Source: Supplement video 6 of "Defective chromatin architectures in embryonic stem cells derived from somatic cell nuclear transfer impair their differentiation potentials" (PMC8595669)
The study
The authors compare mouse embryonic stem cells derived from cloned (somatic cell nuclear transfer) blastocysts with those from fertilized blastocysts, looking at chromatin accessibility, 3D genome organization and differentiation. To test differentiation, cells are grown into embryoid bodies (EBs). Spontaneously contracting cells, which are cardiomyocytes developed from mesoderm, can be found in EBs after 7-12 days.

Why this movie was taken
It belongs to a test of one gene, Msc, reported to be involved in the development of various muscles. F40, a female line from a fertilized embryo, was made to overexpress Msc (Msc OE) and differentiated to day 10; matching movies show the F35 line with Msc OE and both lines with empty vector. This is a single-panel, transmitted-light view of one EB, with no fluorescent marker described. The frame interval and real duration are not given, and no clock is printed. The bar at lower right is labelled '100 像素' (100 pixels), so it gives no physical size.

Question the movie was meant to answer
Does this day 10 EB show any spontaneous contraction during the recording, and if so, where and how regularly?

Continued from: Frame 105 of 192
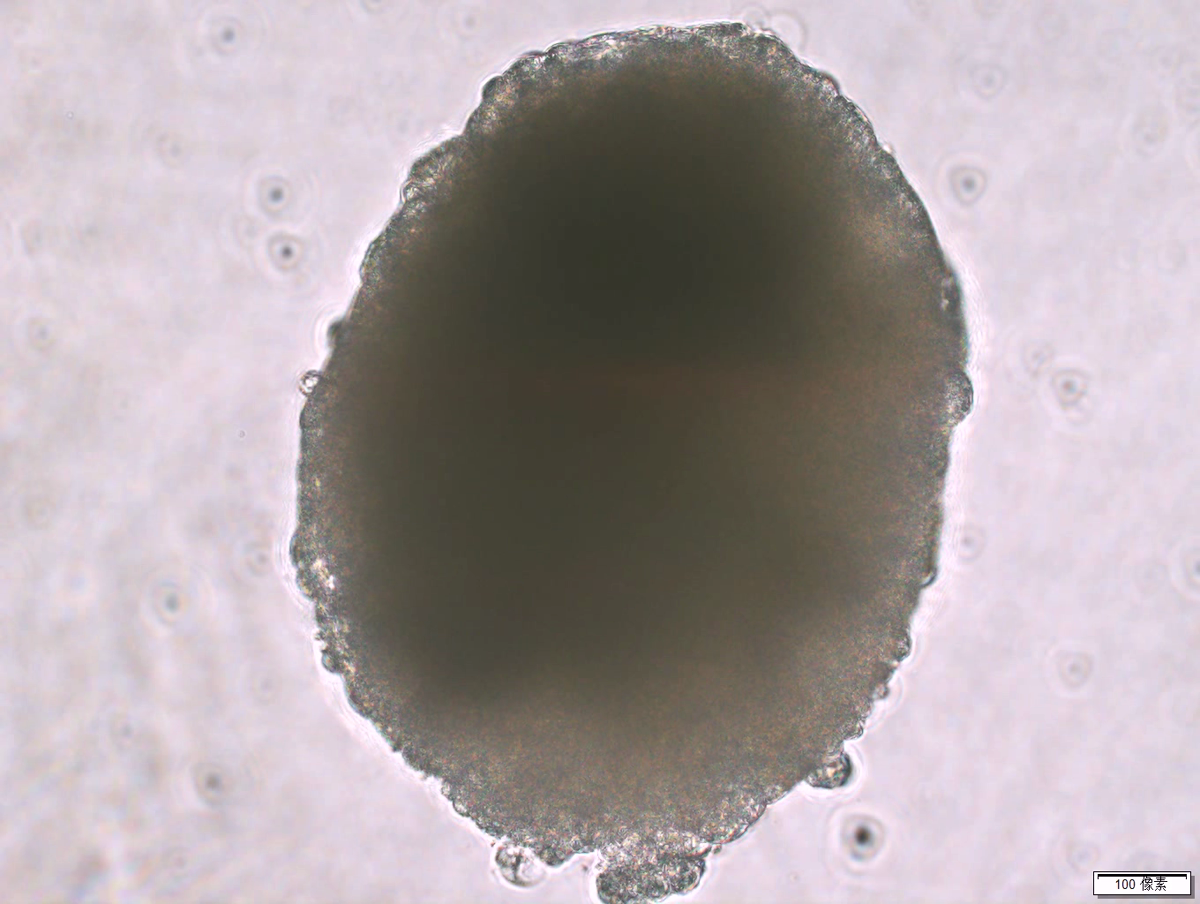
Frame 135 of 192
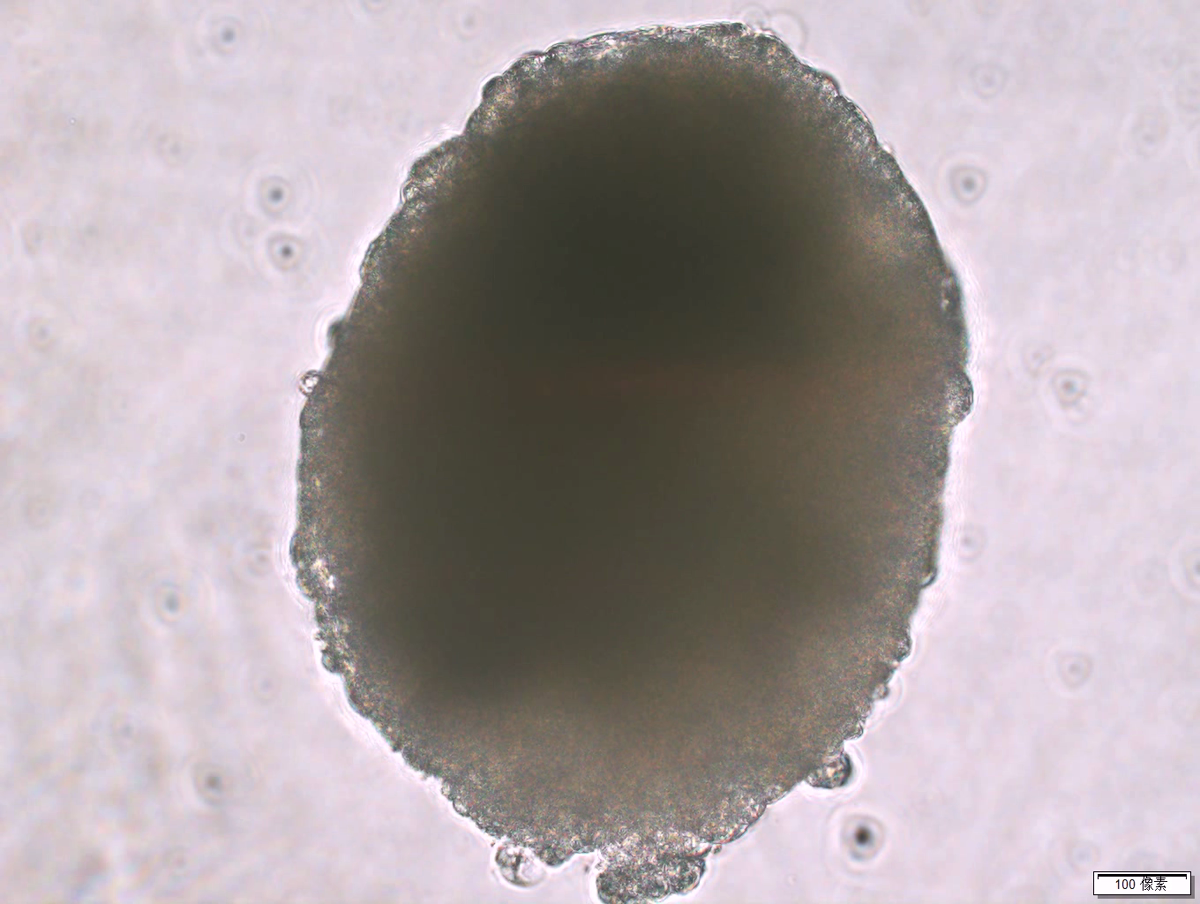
The EB still shows no contraction, and its outline at frame 135 is the same as at frame 105. In every frame between them, the flank bulge, the small knob farther along the rim and the granular cells between them keep their spacing, as does the rest of the visible rim. The interior changes only faintly in tone, with no displacement, so this gives no evidence of cardiomyocytes shortening.

The EB also does not rock or jolt as a whole against its surroundings. If it is only loosely held, which the movie does not tell us, a strong beat deep inside would probably jolt the whole body even when no single stretch of rim was pulled in. Its steadiness therefore argues modestly against a vigorous hidden focus, but not against a weak one. Absent cardiomyocytes and electrically silent ones remain indistinguishable.

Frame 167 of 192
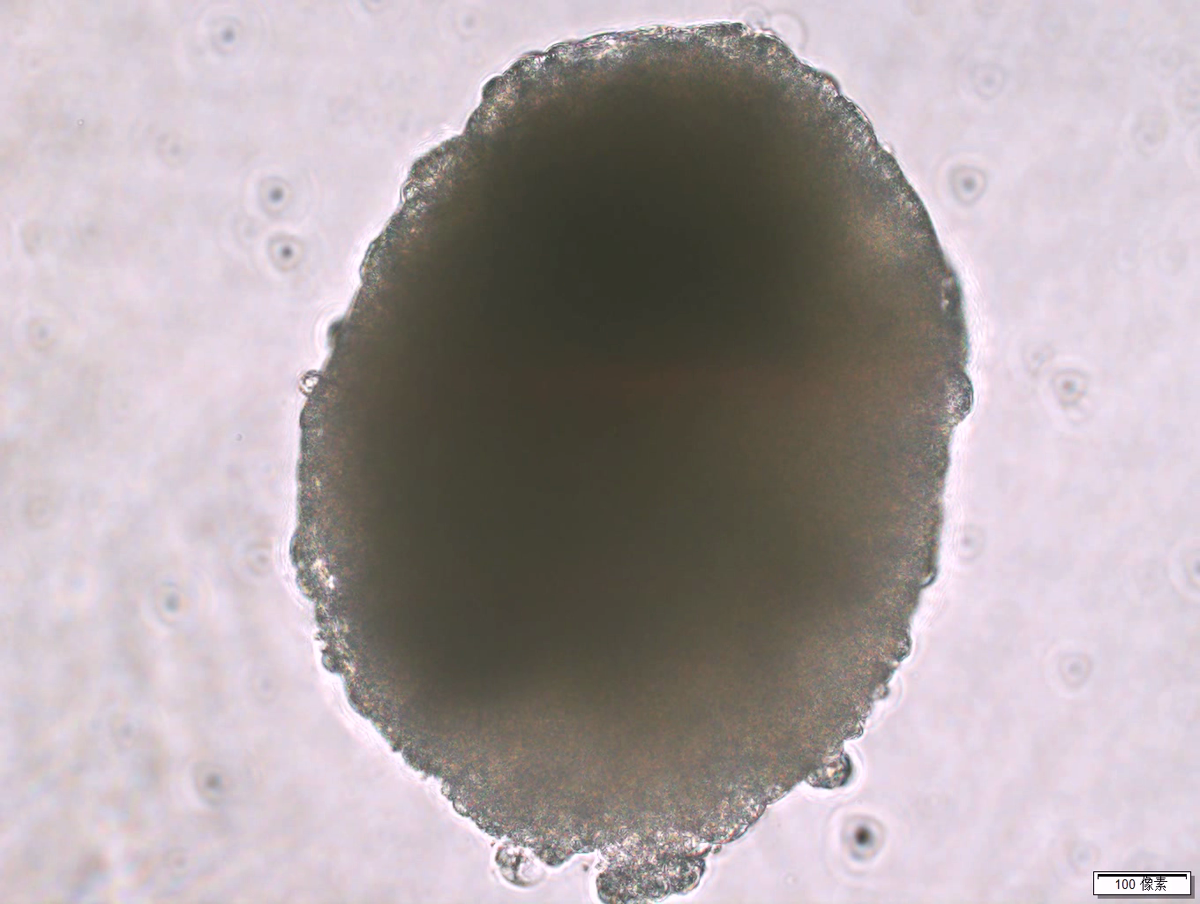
The EB still shows no contraction. In every frame from 135 to 167, the flank bulge, the small knob farther along the rim and the lighter patch inside the flank keep their spacing, with no tug or recoil there or elsewhere on the visible rim. The interior's tone flickers without displacement, so nothing points to a quiet focus starting to beat late in the recording. The granules inside the flank bulge again rearrange noticeably more than those of nearby rim cells while the bulge keeps its outline, which shows slow local movement and not shortening.

This stillness would not by itself mean that Msc failed to act. In other work its protein, also called MyoR, pairs with E-proteins and inhibits MyoD-driven muscle formation, yet it is also needed for some facial muscles, so its effect depends on context [PMC4177542]. MyoD drives skeletal muscle, not heart muscle, so any effect on cardiomyocytes would probably need another route. Whether Msc suppressed, delayed or had no effect on cardiomyocyte formation here cannot be told from this EB alone. A weak deep focus also remains possible.

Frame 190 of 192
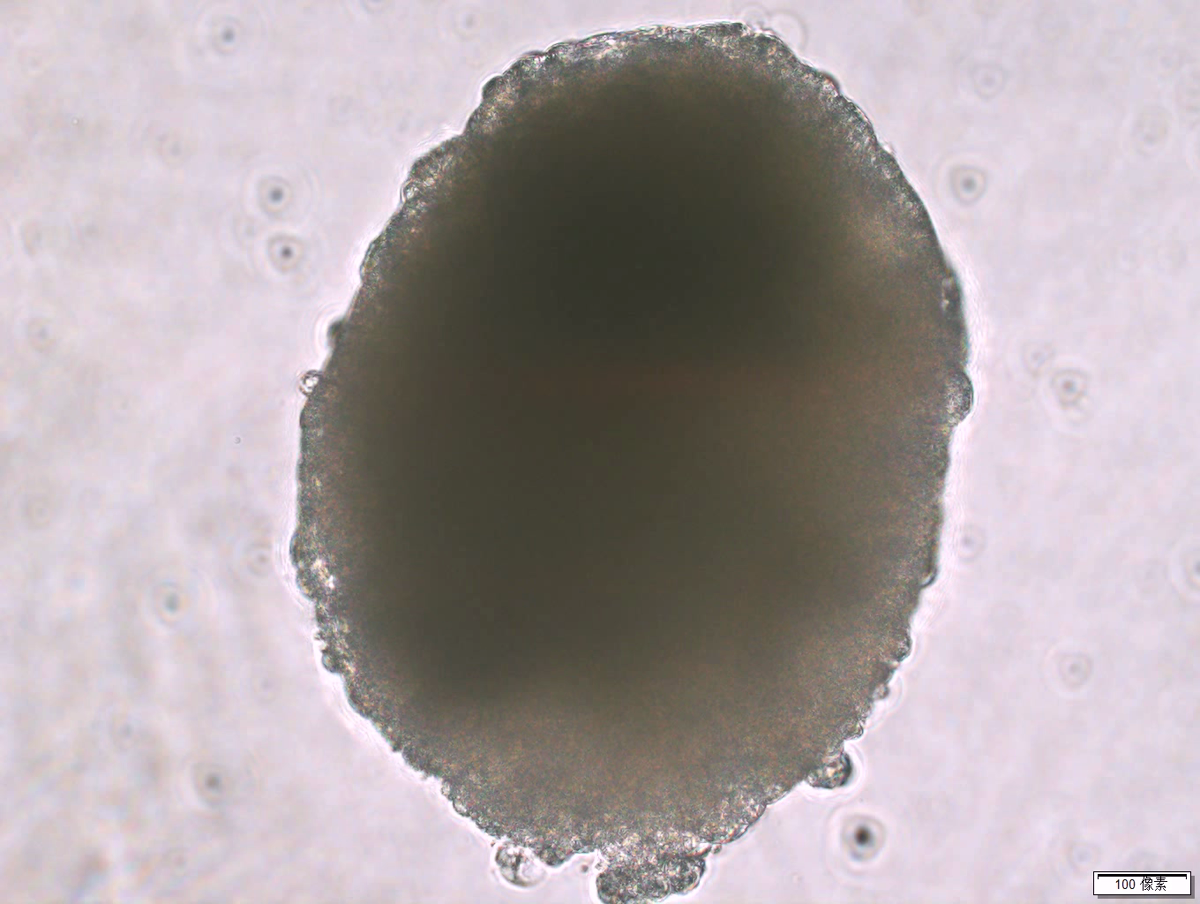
The EB reaches the end of the recording without a visible contraction. In every frame from 167 to 190, the flank bulge, the small knob, the rounded cells between them and the cluster near the budding end keep their spacing, as does the rest of the visible rim. No cell is drawn inward and released, and the interior shows only the same faint tonal flicker. Slow creep of the rim over the recording stays near a thousandth of the EB's width and never reverses as a beat would.

The movie's question therefore gets a negative answer within its limits: no beating site or rhythm can be identified anywhere on the visible rim. The simplest reading is that this EB has no working, coupled cardiomyocytes strong enough to move its visible tissue, though a weak focus in the opaque core remains possible. EB differentiation is notoriously variable in general [PMC10418709], so Msc's effect has to be judged from many EBs against empty vector.

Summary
An embryoid body (EB) is a compact tissue of differentiating stem cells. If its mesoderm makes cardiomyocytes, spontaneous depolarization raises calcium, sarcomeres shorten, and gap junctions spread each beat through coupled cells. Such a beat should tug the surrounding tissue and let it recoil. This F40 Msc-overexpressing EB did neither in any frame, anywhere on its visible rim: quick displacements stayed below about 0.05% of the EB's width. The scalloped rim cells, flank bulge and budding clusters kept their spacing, and the projected area held constant to about 0.1%, so the EB did not compact, spread or visibly shed cells. Its opaque interior changed only in tone, on a fixed ten-frame cycle that fits compression. Two slow changes did occur: the rim crept by about a thousandth of the EB's width, mostly as a slight turn of the whole body, and the granules inside the flank bulge rearranged more than those of other rim cells. Neither tugs and recoils. Real durations are unknown, so frame numbers are the only times available.

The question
No spontaneous contraction is visible, so there is no beating site or rhythm to report. The answer is clear for the whole visible rim, throughout the recording. It is partial for the EB as a whole, because about half of its area is too opaque to show movement and a weak focus could hide there. The study's matching movies show that a beat would be recognizable: the F40 empty-vector EB swings its rim by about 0.3% of its width roughly every 7 to 8 frames, and the F35 empty-vector EB beats about every 10. At a similar frame interval, which is not stated, this recording would span some 20 to 25 such cycles, so a chance pause is unlikely. The F35 Msc-overexpressing EB also shows no beats, only a slow shift. The four movies thus fit less beating with Msc, but one EB per condition cannot establish that Msc is responsible, and stillness does not show whether cardiomyocytes are absent or merely silent.

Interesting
1. The EB has no obvious fluid-filled cavity, although in one mouse protocol about 90% of aggregates were cystic by day 10, with a profile resembling embryonic endoderm [PMC4454777]. Msc's protein has been reported to inhibit early endoderm differentiation (work cited in PMC4177542), and endoderm signals can promote heart formation, so a shortage might link both features. However, the beating empty-vector EBs look solid too, so the culture method is a likelier cause, or the dense core may hide a cavity. Confidence is low. Sections stained for GATA4, laminin and cleaved caspase-3, compared with vector EBs, would test this.

2. Its opacity is uneven, with one end much darker than the other. The tissue could be thicker there, have a dying core, or come from fused EBs. Beating vector EBs also have a very dark region, so opacity alone does not explain the lack of beating. Viability dyes, hypoxia staining and sectioning would separate these, and mixing differently labelled cells would test fusion.

3. The granules inside the flank bulge rearrange, most clearly in frames 10–50 and 140–170, while the bulge's outline holds. Active transport in living cells, a slow change of cell shape, or loosened contents in dying cells could each do this; I favour none strongly. A membrane label with a viability dye, or ATP depletion to stop active transport, would distinguish them.

